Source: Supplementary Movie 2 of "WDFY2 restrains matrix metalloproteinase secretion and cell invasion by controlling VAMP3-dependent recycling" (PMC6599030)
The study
The authors ask where WDFY2, a protein with a lipid-binding FYVE domain and WD40 repeats, sits in the endocytic pathway of cultured human cells, and what it does there.

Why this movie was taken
Earlier movies used cells with extra GFP-WDFY2, which might misplace the protein. Here hTERT-RPE1 cells (human, non-cancerous) carry a GFP-containing tag (NLAP) inserted by CRISPR/Cas9 at the cell's own WDFY2 gene, so WDFY2 is made at its normal level. The cells were also transfected with mCherry-EEA1, a marker of early endosomes. From the tags, green should be WDFY2 and red EEA1; the caption does not state the colours. No drug or other treatment is mentioned. Single panel, live deconvolved widefield fluorescence, one image per second, clock printed from 0 to 60 s. Scale bar 5 µm.

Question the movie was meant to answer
At its normal level, where is WDFY2 relative to EEA1-labelled endosomes, what shapes does its signal take, and how do these change over a minute?

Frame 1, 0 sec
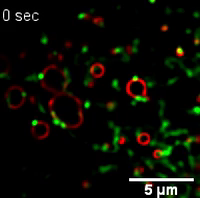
Early endosomes receive internalised cargo and sort it: some stays in the vacuole for degradation, and some leaves through narrow membrane tubules for recycling. EEA1 tethers early endosomes for fusion, binding Rab5 and, through its FYVE domain, the lipid PI3P. WDFY2's FYVE domain also binds PI3P, and a tandem copy of it marks PI3P membranes of different curvatures (PMC8325962). If PI3P alone placed it, WDFY2 should coat every PI3P-bearing rim. With WDFY2 made from its own gene, the cell can show whether it does.

At the start it largely does not. EEA1 outlines the limiting membrane of vacuoles from under 1 to about 2.5 µm across, the largest perhaps swollen by extra EEA1, which promotes fusion. WDFY2 instead gathers in a few spots on these rims, as on the largest vacuole, and in short rods, one lying along the base of a strongly EEA1-labelled endosome and another projecting from a small one. Many elongated WDFY2 structures, some over 1 µm long, carry little EEA1. These are probably endosomal tubules. WDFY2 may need something beyond PI3P, such as high curvature or a partner protein, or the extra EEA1 may crowd it off the rims. Tubules that look detached could join a vacuole outside this focal plane. The coming minute can test whether the rim spots persist and give rise to tubules.

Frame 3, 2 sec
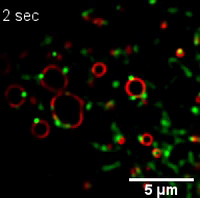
The vacuoles and the WDFY2 membranes run on different clocks. EEA1-coated rims barely change in 2 s, whereas WDFY2 tubules bend, shorten or fade within a single second. The long tubule near the small endosomes is dimmer at 1 s and reduced to shorter pieces by 2 s, which could be fission or simply tilting out of focus.

Several rim spots persist, including those on the two smaller, weakly EEA1-labelled vacuoles, so they look like lasting domains rather than chance contacts. Others change shape in place: beneath the strongly labelled endosome the rod contracts to a patch and then resolves into two spots, and on the upper of the touching vacuoles an elongated streak gives way to one compact spot. WDFY2 probably marks the bases of tubules that swing, retract or turn end-on, perhaps pulled by microtubule motors. Tubules sliding past a vacuole could look similar, and no spot has yet clearly extended a tubule.

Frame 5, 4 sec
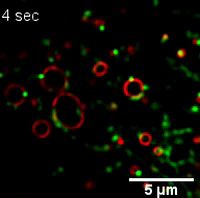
WDFY2 domains are being remodelled on vacuoles whose EEA1 coat stays almost constant, so EEA1 alone cannot be setting where WDFY2 sits. Under the strongly labelled vacuole, the two spots rearrange within 2 s into a crescent hugging the base and a short bud on the flank, while the spot at its top persists. WDFY2 may be spreading along the membrane, or a tubule may be folding flat against it.

The smallest of the weakly labelled vacuoles loses its only spot by 3 s with its rim intact, so my earlier claim that both such spots are lasting was too strong; its neighbour keeps its own. Tubule detachment, protein release or movement out of focus could each explain the loss.

Beside a small endosome carrying both proteins, WDFY2 now appears as a branched, EEA1-poor network that seems to meet the endosome at a bright junction. This is the best candidate so far for tubules joined to an early endosome, though widefield resolution cannot separate continuity from close contact.

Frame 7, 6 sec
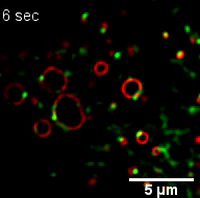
The small endosome keeps its hold on the branched WDFY2 network, which strengthens the case that these tubules are joined to it. WDFY2 bridges the EEA1-labelled rim and the network throughout, while the far side branch disappears and the distal tubule shortens. A stable base with a changeable tip would suit a sorting tubule pulled, retracted or cut at its far end, though tilting out of focus could also hide a branch.

On the neighbouring ring-shaped endosome, a faint WDFY2 patch brightens within a second into a cap overlapping EEA1, then becomes more compact. WDFY2 may be recruited or gathered there, or a tubule may have collapsed onto the rim. The largest vacuole similarly concentrates part of its WDFY2 streak into a bright spot, leaving a tail along the membrane.

The strongly labelled vacuole's top spot, which I called persistent, has now nearly faded, so even bright domains can be short-lived.

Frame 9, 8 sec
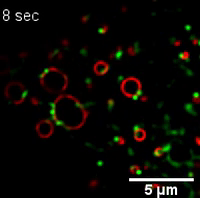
The small endosome may now be loosening part of its WDFY2 network. At 7 s a stem from its rim forks into two arms; by 8 s one is a short, bright WDFY2 rod on the endosome, while the longer arm curves away with its root thinned to a faint thread, about half as bright as at 4–5 s. A recycling tubule nearing scission would fit, but a neck that is leaving focus or losing WDFY2 would look the same.

On the nearby ring-shaped endosome, the cap shifts outward over 2 s into a knob with less EEA1 overlap, as expected if WDFY2 follows membrane budding from the EEA1-coated body. The largest vacuole breaks its streak into separate spots along one side. On the opposite side, a faint rim patch brightens and a tubule appears beside it, the first candidate for a rim spot extending a tubule. Since a WDFY2 spot already lay just outside, an existing tubule may instead have swung into view.

The smallest weakly labelled vacuole, bare since 3 s, regains a rim spot at 7 s and loses it again by 8 s, so its first loss need not have been a permanent detachment.

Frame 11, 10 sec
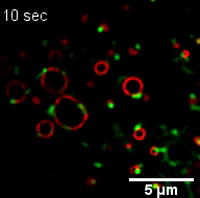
The small endosome has probably not shed its tubule: the thread to the curved arm almost vanishes at 9 s, yet by 10 s a WDFY2 stem again runs from the EEA1 rim to that arm. A thin neck that left focus or briefly held little WDFY2 explains this most simply, although separated membranes could have touched or fused again. As the link returns, WDFY2 dims on the endosome's far rim and is concentrated at the neck, as if drawn toward the tubule.

The nearby ring-shaped endosome gives the clearest view yet of a rim domain extending. Its knob lengthens into a short, EEA1-poor rod at 9 s, then shortens by 10 s with its base in place, which fits a tubule pulled out and recoiling, or tilting.

The largest vacuole's candidate tubule vanishes by 9 s, leaving a rim spot that becomes a streak along EEA1-labelled membrane. It may have collapsed onto the rim, but sustained outgrowth is now unlikely.

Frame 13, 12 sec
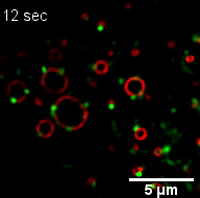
The cell has lost most of its EEA1-poor WDFY2 tubules from view. By 12 s WDFY2 signal has fallen to about 40% of its starting level while EEA1 keeps about 90%; WDFY2 away from EEA1 membranes drops by about three quarters, that beside them by about two fifths. Tubules may be retracting, breaking up or leaving this focal plane, and bleaching of GFP would erase the dimmest first.

On the rims, WDFY2 domains keep trading places with the membrane just outside. On the largest vacuole, the streak along the EEA1 rim points outward by 11 s and becomes a spot just beyond it by 12 s, so I dismissed outgrowth there too soon. The strongly labelled vacuole does the reverse in part, as its basal crescent dims and splits into an outer spot and a patch overlapping EEA1.

The small endosome gathers its stem into a compact WDFY2 knob, leaving only a dim link to the curved arm.

A rim spot on the leftmost vacuole almost disappears at 11 s and returns in the same place by 12 s, so some losses are brief and the site persists. WDFY2 also begins to appear on one flank of the isolated, almost bare EEA1 ring between the touching vacuoles and the strongly labelled vacuole.

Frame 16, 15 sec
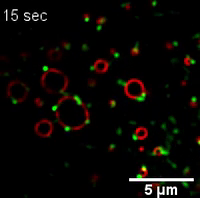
WDFY2 domains can apparently travel around an endosome as well as bud from it. On the ring-shaped endosome, the main WDFY2 site shifts from one pole along the flank, about 0.7 µm in 3 s, while the EEA1 ring stays in place. The domain probably slides through fluid membrane, perhaps pulled by a motor on its tubule; rotation of the endosome, or one site fading as another brightens, would look similar.

The small endosome again joins its WDFY2 stem to the neighbouring network at 13 s, separates from it at 14 s and rejoins by 15 s. Repeated reconnection argues further against fission, and WDFY2 now also occupies its opposite side, suggesting a second tubule site.

The strongly labelled vacuole's basal patches merge into one band by 13 s, so the split I noted was not lasting. A nearby WDFY2 spot becomes a rod touching its rim, either an arriving tubule or a previously hidden neck. The largest vacuole gains a bright streak along its EEA1 rim by 15 s.

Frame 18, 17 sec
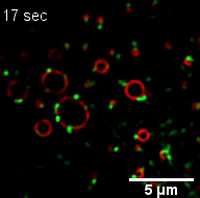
The small endosome seems to be reorganising its tubule base rather than losing it. Its WDFY2 stem rounds up into one bright knob at 16 s, then opens by 17 s into two EEA1-poor arms running in opposite directions along that side. Meanwhile the endosome moves about 0.4 µm toward this side, perhaps because motors on the tubules pull the body along, though the whole organelle could also be rolling. Its opposite WDFY2 site has gone by 16 s, so my suggestion of a second tubule site there is weakened.

The largest vacuole turns a single flank spot into a crescent and a separate spot within a second, and both remain at 17 s. The domain may have split, or another tubule base come into focus. Its basal spot lengthens outward into a short bud, while a streak on its rim condenses into a spot.

The strongly labelled vacuole keeps its flank rod throughout, favouring an attached tubule over a passing one.

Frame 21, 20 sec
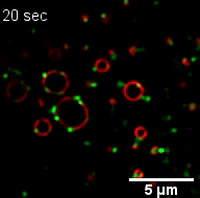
The strongly labelled vacuole now shows the most orderly budding so far. Its basal WDFY2 band gathers into a knob by 18 s, bulges off the rim at 19 s, and by 20 s forms a bright tip about 0.5 µm out, joined by a thin, dimmer stalk with little EEA1. WDFY2 probably concentrates first and then moves out with a tubule, though a tubule folded against the rim could simply have swung outward.

The small endosome springs back about 0.4 µm by 18 s, just as one arm reaches about 1 µm out, and drifts a further 0.3 µm from its network by 20 s. WDFY2 spreads over its rim and stem before condensing into a bright neck, with only faint arms beyond. Moving away as the arm lengthens suggests that the body and the arm are pulled apart, and weakens my idea that motors on those tubules were pulling the body toward them.

The ring-shaped endosome's WDFY2 site shifts from flank to base, where it meets a small EEA1 endosome. Tethering or a shared tubule is possible; fusion is not shown.

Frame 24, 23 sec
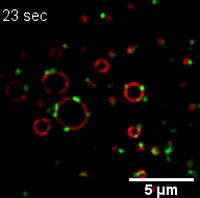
The ring-shaped endosome and its small EEA1 neighbour pull apart, and each keeps part of the WDFY2 between them. Their bridge becomes beaded at 21 s and separates into two spots by 22 s. By 23 s, one spot lies on each endosome about 0.6 µm apart, the ring having moved away by about 0.5 µm. A shared tubule may have stretched and broken, or two tubules that merely touched may have released; a faint neck could also remain unseen. Fusion through this contact now looks unlikely.

The strongly labelled vacuole changes the site it uses. Its flank rod extends outward at 21 s, then leaves a spot on the rim and only faint signal beyond, and its basal stalk fades. On the opposite flank, a new WDFY2 patch overlapping EEA1 appears at 20 s and is a bright spot from 21 to 23 s. A domain may have formed there, or arrived along the rim or into focus.

The small endosome draws WDFY2 onto its body as its network parts from it by 23 s. Earlier reconnections caution against calling this fission. Its EEA1 has also fallen to under half its starting level, against about four fifths for the whole field, so the endosome may be leaving focus. EEA1 near the network's far end suggests that it might belong partly to another endosome.

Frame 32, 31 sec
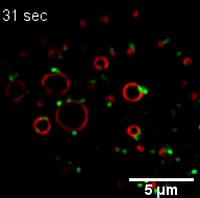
WDFY2 repeatedly gathers on an EEA1 rim before moving outward, which strengthens the case for domains that form tubules. The largest vacuole gives a candidate for shedding: its flank WDFY2 lifts off as a loose loop at 24 s, is a patch just outside the rim at 25–26 s, and resolves at 27 s into a spot on the rim and another about 0.6 µm out. The outer spot is gone at 28 s while the rim spot stays, as if a tubule had detached from a lasting base, though it could have left focus.

On the strongly labelled vacuole, separate flank spots merge by 27 s into a crescent about 1 µm long, overlapping EEA1, which draws up into a knob that bulges off the rim by 31 s. The upper of the touching vacuoles condenses its WDFY2 cap into a spot by 26 s, extends it as an EEA1-poor rod at 27–30 s, then folds it toward the rim. Pulling and recoil would fit, as would a pivoting tubule.

The small endosome's network stays apart until 27 s, but an arm spans the gap at 28 s. By 30 s most of the network has gone and a bright knob sits on the endosome, so the parting at 23 s was probably not final.

The ring-shaped endosome's small neighbour loses its WDFY2 by 26 s while keeping EEA1, so its share was short-lived.

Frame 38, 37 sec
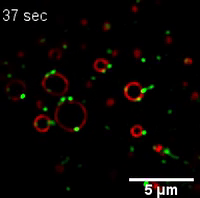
The strongly labelled vacuole appears to reuse one flank site for tubule formation. Its WDFY2 knob sends out a tip at 32 s that is barely joined at 33 s and is a separate spot about 1 µm away at 34 s, gone by 35 s: possible tip scission, or exit from focus. The base stays, spreads along the rim at 34–35 s, gathers again at 36 s, and by 37 s carries a beaded, EEA1-poor tubule reaching nearly 1 µm out. A separate basal patch brightens while still overlapping EEA1, possibly a domain that has not yet budded.

The small endosome is met by a brighter neighbouring EEA1 endosome, which touches it by 34–35 s. Its own ring then fades to a faint EEA1 remnant beside that neighbour. They could be fusing, or the dim ring may be slipping under the bright one or out of focus. A WDFY2 tubule about 1 µm long trails on the side away from the neighbour, so the site can re-extend after its network disappeared.

The isolated EEA1 ring, which had carried WDFY2 mainly on one flank, gains a spot at 33 s that stays on its base, plus a spot on the other flank at 37 s. The small ring beside the largest vacuole likewise gains WDFY2 along its flank at 35–37 s.

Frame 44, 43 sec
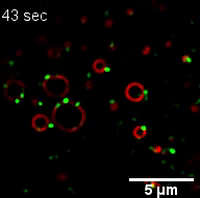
WDFY2 domains now mostly coalesce. The isolated EEA1 ring replaces its base and flank spots by 38–40 s with one bright knob that holds its place through 43 s. The small ring beside the largest vacuole condenses its flank streak at 38 s into a bright knob that also stays, so two rings that were nearly bare of WDFY2 at 31 s now carry a steady site. The largest vacuole fuses two spots at its top into a bar, then a knob, while its bright basal spot fades. Domains probably diffuse in the membrane and join on contact, though tubule bases folding together would look similar.

The strongly labelled vacuole may shed a tubule tip: at 38 s its outer segment is a rod joined to the flank only by a trace of WDFY2, and at 39 s only a dimmer, closer segment is left. The flank site extends a new rod at 40–41 s, so the base outlasts its tubule, but recoil or exit from focus is not excluded. The basal patch I thought unbudded bulges outward at 40–41 s before fading.

The small endosome's trailing tubule contracts by 38 s to a knob, which drifts from about 0.8 to 1.2 µm from the bright neighbouring EEA1 body. Faint EEA1 between them is probably what remains visible of the small endosome itself.

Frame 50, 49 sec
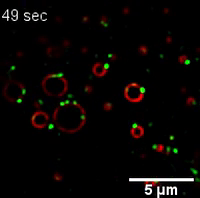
WDFY2 domains seem mobile along the membrane yet able to launch tubules. The isolated EEA1 ring carries its bright knob about 0.5 µm around its rim by 46 s. At 47 s a thin, EEA1-poor extension points from the knob toward a small EEA1 endosome. It shortens by 48 s, and at 49 s the knob is compact while a separate WDFY2 spot lies beside that endosome. The tubule may have broken, leaving membrane there, or simply recoiled as another domain came into focus.

The small ring beside the largest vacuole does something similar: a second spot appears at its base at 45–46 s, the two join into a rod leading off the rim at 48 s, and by 49 s a compact knob lies just off the ring.

The ring-shaped endosome's knob circles about 0.7 µm across its top. Followed almost continuously since 10 s, apart from dim moments near 25–27 s, this site has gone once round the rim in one direction, about 0.1 µm per second. Either the tubule base slides through the membrane or the organelle rolls. The strongly labelled vacuole spreads its knob into a crescent along the flank at 46–47 s, then regathers it, supporting a reusable site.

Coalescence is reversible, or only apparent: the largest vacuole's single bright top knob gives way to several spots from 47 s.

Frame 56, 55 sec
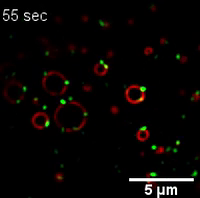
WDFY2 domains keep changing shape and position on intact EEA1 rims, apparently as tubules extend and recoil. On the ring-shaped endosome, the knob lengthens outward as an EEA1-poor rod at 51 s, its base overlapping EEA1, then becomes compact at 52–53 s. It stretches along the flank at 54 s and lies across the top by 55 s, moving back against its earlier direction of travel, more likely a tubule swinging over than a domain sliding that far within a second. The ring itself moves about 0.7 µm by 53 s and partly returns, so forces may be tugging on the membrane.

The small ring beside the largest vacuole regains WDFY2 on its rim: the outlying knob becomes a streak reaching the ring at 50 s and sits on its flank by 54–55 s, as if a tubule had retracted. The isolated ring instead spreads its knob into a crescent at 54 s that resolves into two spots.

Beyond the bright neighbour of the small endosome, near the small endosome's faint EEA1 remnant, two WDFY2 spots join as one rod at 50 s, then separate again, so apparently detached spots can belong to one tubule. The strongly labelled vacuole keeps its flank knob throughout.

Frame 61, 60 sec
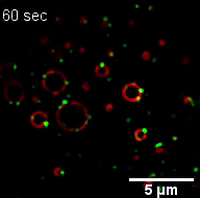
WDFY2 tubules keep extending and recoiling to the end, mostly from lasting sites. The small ring beside the largest vacuole spreads WDFY2 along its base at 56 s, projects it as a rod at 58 s and regathers it into a knob by 60 s. The largest vacuole's two top spots are bridged at 56–57 s, look separate at 58 s and are joined by a faint arc at 59 s, so they probably belong to one tubule passing through focus.

The isolated ring fuses its two spots into a curved rod at 56 s. At 57 s WDFY2 appears on the adjacent small EEA1 endosome and stays through 60 s: a candidate membrane transfer, though independent recruitment is equally possible.

The ring-shaped endosome's knob continues backward round the rim, about 0.5 µm in 5 s. Such steady movement suggests that its base, too, is shifting, or that the organelle is rolling back. The bright neighbour of the small endosome swings its own knob from flank to top and stretches it into a rod, probably a pivoting tubule.

At normal levels, then, WDFY2 favours mobile subdomains and EEA1-poor tubules over whole rims. PI3P alone is unlikely to explain that pattern; curvature, a partner, or crowding by extra EEA1 might. Scission remains unproven.

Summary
Early endosomes sort internalised cargo between a vacuole and narrow recycling tubules. Here EEA1 coats vacuole membrane, while WDFY2 occupies spots on the rim and EEA1-poor rods and networks beside it (0 s). WDFY2 membranes change within a second, whereas most large EEA1 rims last the minute. Free tubules disappear early: WDFY2 signal falls to about 40% by 12 s, EEA1 only to about 90%. The strongly labelled vacuole gathers basal WDFY2 into a knob at 18 s and carries it out on a thin stalk by 20 s; a second site, on its flank from 20 s, extends at 32 and 37 s and is still there at 60 s. The small endosome repeatedly loses and regains contact with a branched network (9–28 s), so gaps there do not prove scission. On the ring-shaped endosome, one WDFY2 site can be followed almost continuously once round the rim between 10 and 49 s, then partly back. The simplest reading is mobile tubule bases whose tubules extend, pivot and recoil. In other work, motors such as dynein extend endosomal tubules while branched actin pushes on the endosome at the tubule neck (PMC8047104). Neither cytoskeleton nor cargo was imaged here, and movement through focus could mimic many of these changes.

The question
The movie answers this partly: localisation and shape clearly, mechanism not. At its normal level, WDFY2 lies on or beside many EEA1 endosomes but overlaps EEA1 only in patches, over about a seventh of its area at 0 s and roughly a fifth to a third later. It forms spots, crescents, knobs, rods and, early on, branched networks (0, 8 s). Over seconds these shapes interconvert: the knob at 18 s becomes a stalked tip at 20 s, and a beaded tubule projects at 37 s. By 60 s compact spots predominate. Rods rooted on rims support tubule association, but widefield imaging cannot prove membrane continuity or fission. The movie does not test WDFY2's function. In the companion movies, extra GFP-WDFY2 and a tandem WDFY2 FYVE probe coat whole rims as well as tubules, and that probe marks PI3P at different curvatures (PMC8325962). So the sparse rim signal here need not mean that PI3P is absent; low WDFY2 levels, a tubule partner or competition from transfected EEA1 could restrict it. EEA1-poor membrane may still contain PI3P, since EEA1 also needs Rab5.

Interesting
First, small rings often carry one dominant WDFY2 knob, which can travel: on the ring-shaped endosome it circles the rim at about 0.1 µm per second, while the largest vacuole carries several spots (17, 60 s). Sites might compete for a limited pool of WDFY2 or a partner, and either slide or turn with a rolling organelle. Confidence is moderate for the movement, low for competition, with few endosomes in one focal plane. Fast 3D imaging with a second mark fixed on the rim would test it.

Second, the small ring beside the largest vacuole loses its spot at 3 s, shows only brief patches for half a minute, then bears a bright site, on or just off its rim, from 38 s to the end. Endosomes may rebuild tubule sites, or rotation may return one to focus. Confidence is moderate for reappearance, low for rebuilding. Volumetric tracking and photobleaching recovery could distinguish these.

Third, WDFY2 away from EEA1 membranes drops by about three quarters in 12 s, that beside EEA1 by about two fifths, and both level off after 30 s. Tubules may have retracted or broken up, but focus drift or GFP bleaching could contribute: the small endosome beside the network also loses over half its EEA1 by 23 s. The loss of signal is clear; its cause is uncertain. Lower-light volumetric imaging with a membrane-cargo marker, with and without acute microtubule or actin disruption, would help.

